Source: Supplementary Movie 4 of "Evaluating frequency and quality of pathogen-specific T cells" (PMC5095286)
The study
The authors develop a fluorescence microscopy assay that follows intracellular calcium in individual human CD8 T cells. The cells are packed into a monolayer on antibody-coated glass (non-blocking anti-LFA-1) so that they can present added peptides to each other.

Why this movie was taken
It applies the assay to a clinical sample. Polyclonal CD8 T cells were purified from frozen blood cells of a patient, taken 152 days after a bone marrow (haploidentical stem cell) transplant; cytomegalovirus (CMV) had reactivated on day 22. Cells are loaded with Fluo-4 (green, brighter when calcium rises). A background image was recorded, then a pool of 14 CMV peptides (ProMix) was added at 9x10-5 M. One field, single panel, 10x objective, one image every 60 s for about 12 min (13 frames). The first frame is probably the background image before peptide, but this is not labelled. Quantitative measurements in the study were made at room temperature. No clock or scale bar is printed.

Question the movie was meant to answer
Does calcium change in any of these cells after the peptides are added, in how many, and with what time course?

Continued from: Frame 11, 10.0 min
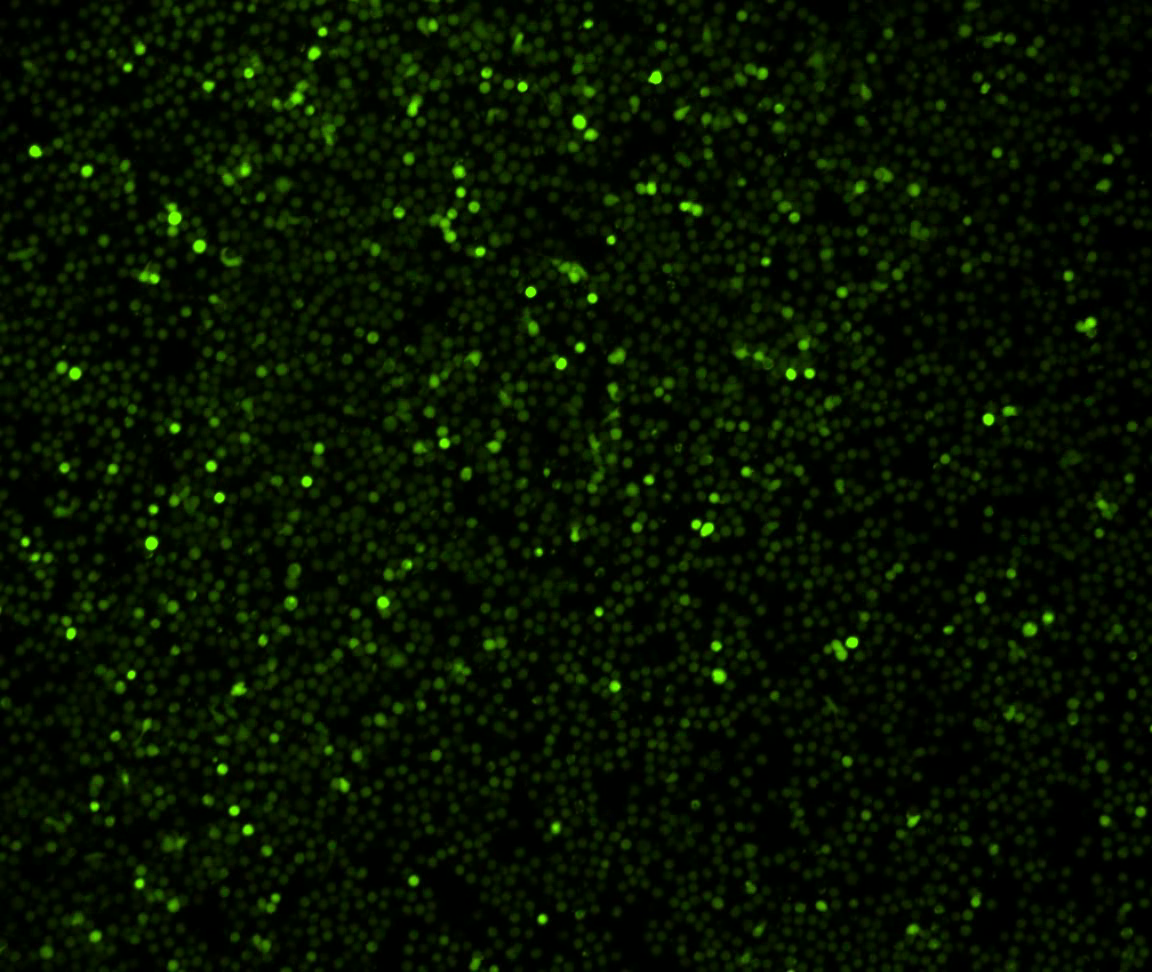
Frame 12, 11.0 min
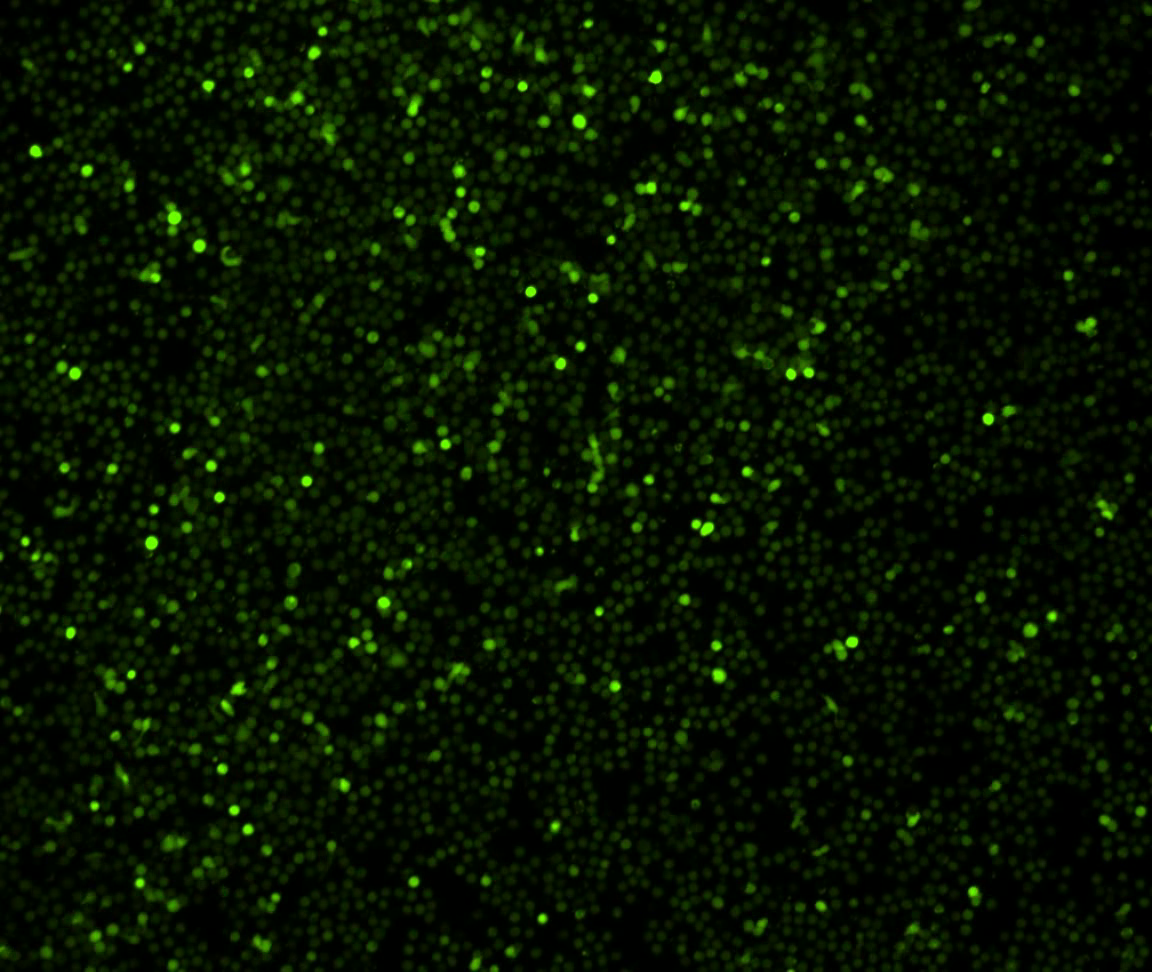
Recruitment continues at 11 min, with about a hundred cells starting in this minute, mostly to moderate calcium levels, while other T cells lose part of theirs. Below and left of centre, one cell's Fluo-4 rises clearly from near-resting, and a scatter of sharply focused cells near the top brightens moderately. Near the top, a cell beside a long-bright neighbour drops from its 10 min peak but stays well above rest, and one of the bright pair right of the upper centre also dims partly. Both remain in place, so pumps probably cleared some of the calcium while entry continued. With one image a minute, faster oscillations would be missed.

Near the centre, a faint column that has been filling in over several minutes brightens into a chain of touching or stretched cells. The irregular patch above it resolves into two round cells and a blurred neighbour, so a crawling or overlying cell probably made it seem to spread at 10 min. Several other signals are elongated, perhaps from motile cells, and elongated outlines are more frequent among the bright cells than they were in the first minutes. Such shapes weaken counts of responders. Most initially bright cells stay steady, so they look more like damaged or heavily loaded cells than responders.

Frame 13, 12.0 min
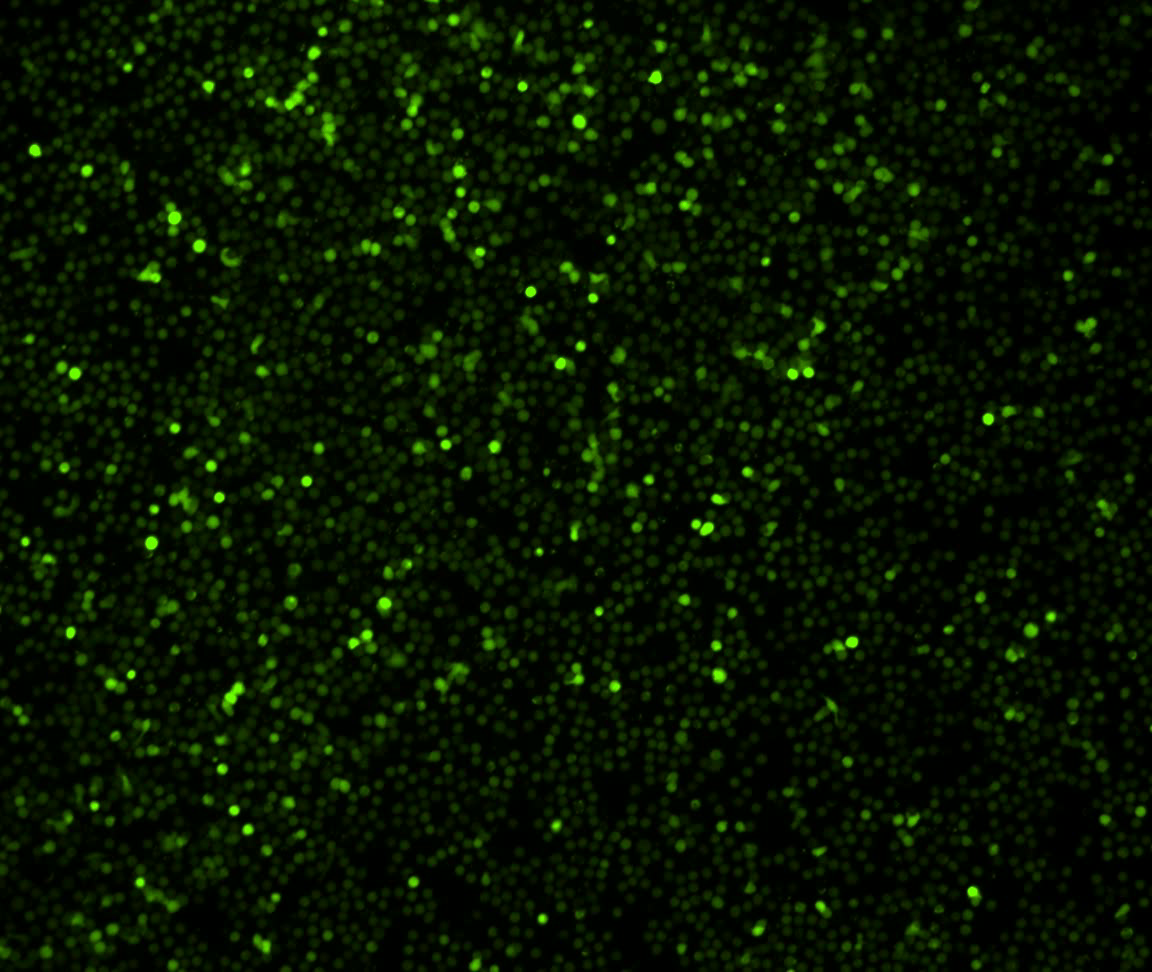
The calcium response is still growing at 12 min: about 115 T cells start a rise in this last minute, the most of any interval, and roughly 320 now stand above their early Fluo-4, so there is no plateau. Left of centre, one cell goes from moderate to strongly bright in place. Above it, a second cell lights up beside a moderately raised one, and lower left a cell touching a bright neighbour also climbs. These rises fit continued, unsynchronised receptor triggering of store release and Orai1 entry.

Other cells lose calcium, though fewer than start. One near the upper left corner drops from bright to moderate, and one near the top, beside a steadily bright cell, fades. The chain near the centre dims only slightly and remains brighter than at 10 min, so its cells are holding most of their signal.

Most neighbours remain at rest, and many initially bright cells persist. Overall, calcium changes in a scattered minority, with staggered onsets and brief, repeated and sustained signals. This is compatible with CMV-reactive clones, but without a no-peptide control for this sample their number cannot be fixed.

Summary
Packed CD8 T cells serve both as peptide presenters and as responders. From other work, T-cell receptor triggering releases stored calcium through IP3 and then opens Orai1 channels (PMC3687208), which Fluo-4 reports as brightening. At 0 min most cells rest at low calcium, while about a hundred are already bright. Most of these stay bright in place to 12 min, so they are probably damaged or heavily dye-loaded, though a few dim or recover.

Between 0 and 1 min loose cells leave or arrive and the haze between cells falls, probably because peptide is added then. From 1 to 3 min only a few cells change. About 15 are raised at 4 min and 50 at 5 min, and recruitment then accelerates to about 110 at 7 min, 225 at 10 and 320 at 12. Some rise within a minute and stay high, others climb stepwise, return toward rest or fire again. The cells that do not respond keep the same dim level, and recruitment has not levelled off at 12 min.

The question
Yes for calcium, only partly for its cause. Calcium rises in a minority: at 12 min about 320 of some 4,000 cells (8%, or 6 to 9% with stricter or looser criteria) stand clearly above their 1 to 3 min level. About 500 (13%) do so at some time, an upper estimate because crawling or overlapping cells can be counted. About two-thirds of the rises are still present one to six minutes later, and roughly one in eight of these cells rises again after falling. Onsets start mainly at 4 to 5 min and become more frequent, about 40 a minute at 5 min and 115 at 12. In the study's two healthy-donor movies, new rises peaked within about two minutes of the first image and the raised number was nearly flat by five, at 6 to 8% of cells. The patient's response is thus similar in size but later and slower. In its non-stimulatory peptide movie, at most 6 of about 1,760 cells rose, but those were a T-cell clone. This makes peptide the likely trigger, yet the patient's own cells have no control here, so CMV specificity and the true responder number are not shown.

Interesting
First, raised cells often touch, yet they do so about as often as chance predicts. At 12 min there are 57 close pairs, against 35 to 60 expected from random cells with the same regional density, and new signals are no commoner beside the early bright cells. Calcium spreading through perforin attack or neighbour engagement is therefore not needed, although a weak effect could be missed. Faster imaging with a death dye and CD107a staining would test it.

Second, elongated outlines rise from 2 to 4% of bright objects in the first minutes to 13% at 11 to 12 min. Activated cells may be polarising or crawling, and one curls into a crescent around a neighbour. Touching cells that merge inflate this number, so the trend is moderately certain and the cause is not. Higher-magnification imaging with a membrane dye and actin inhibition would help.

Third, responders are denser along the top (up to 13% of cells in its middle and right parts) and in the lower left (11%) than toward the lower right (4 to 5%). Uneven illumination does not explain this well, because the top right has the dimmest resting cells and the pattern survives scaling to local brightness. Uneven peptide arrival or cell contact is a better guess. Confidence is moderate for the pattern and low for the cause. A tracer dye with the peptide and a mock addition would separate these.

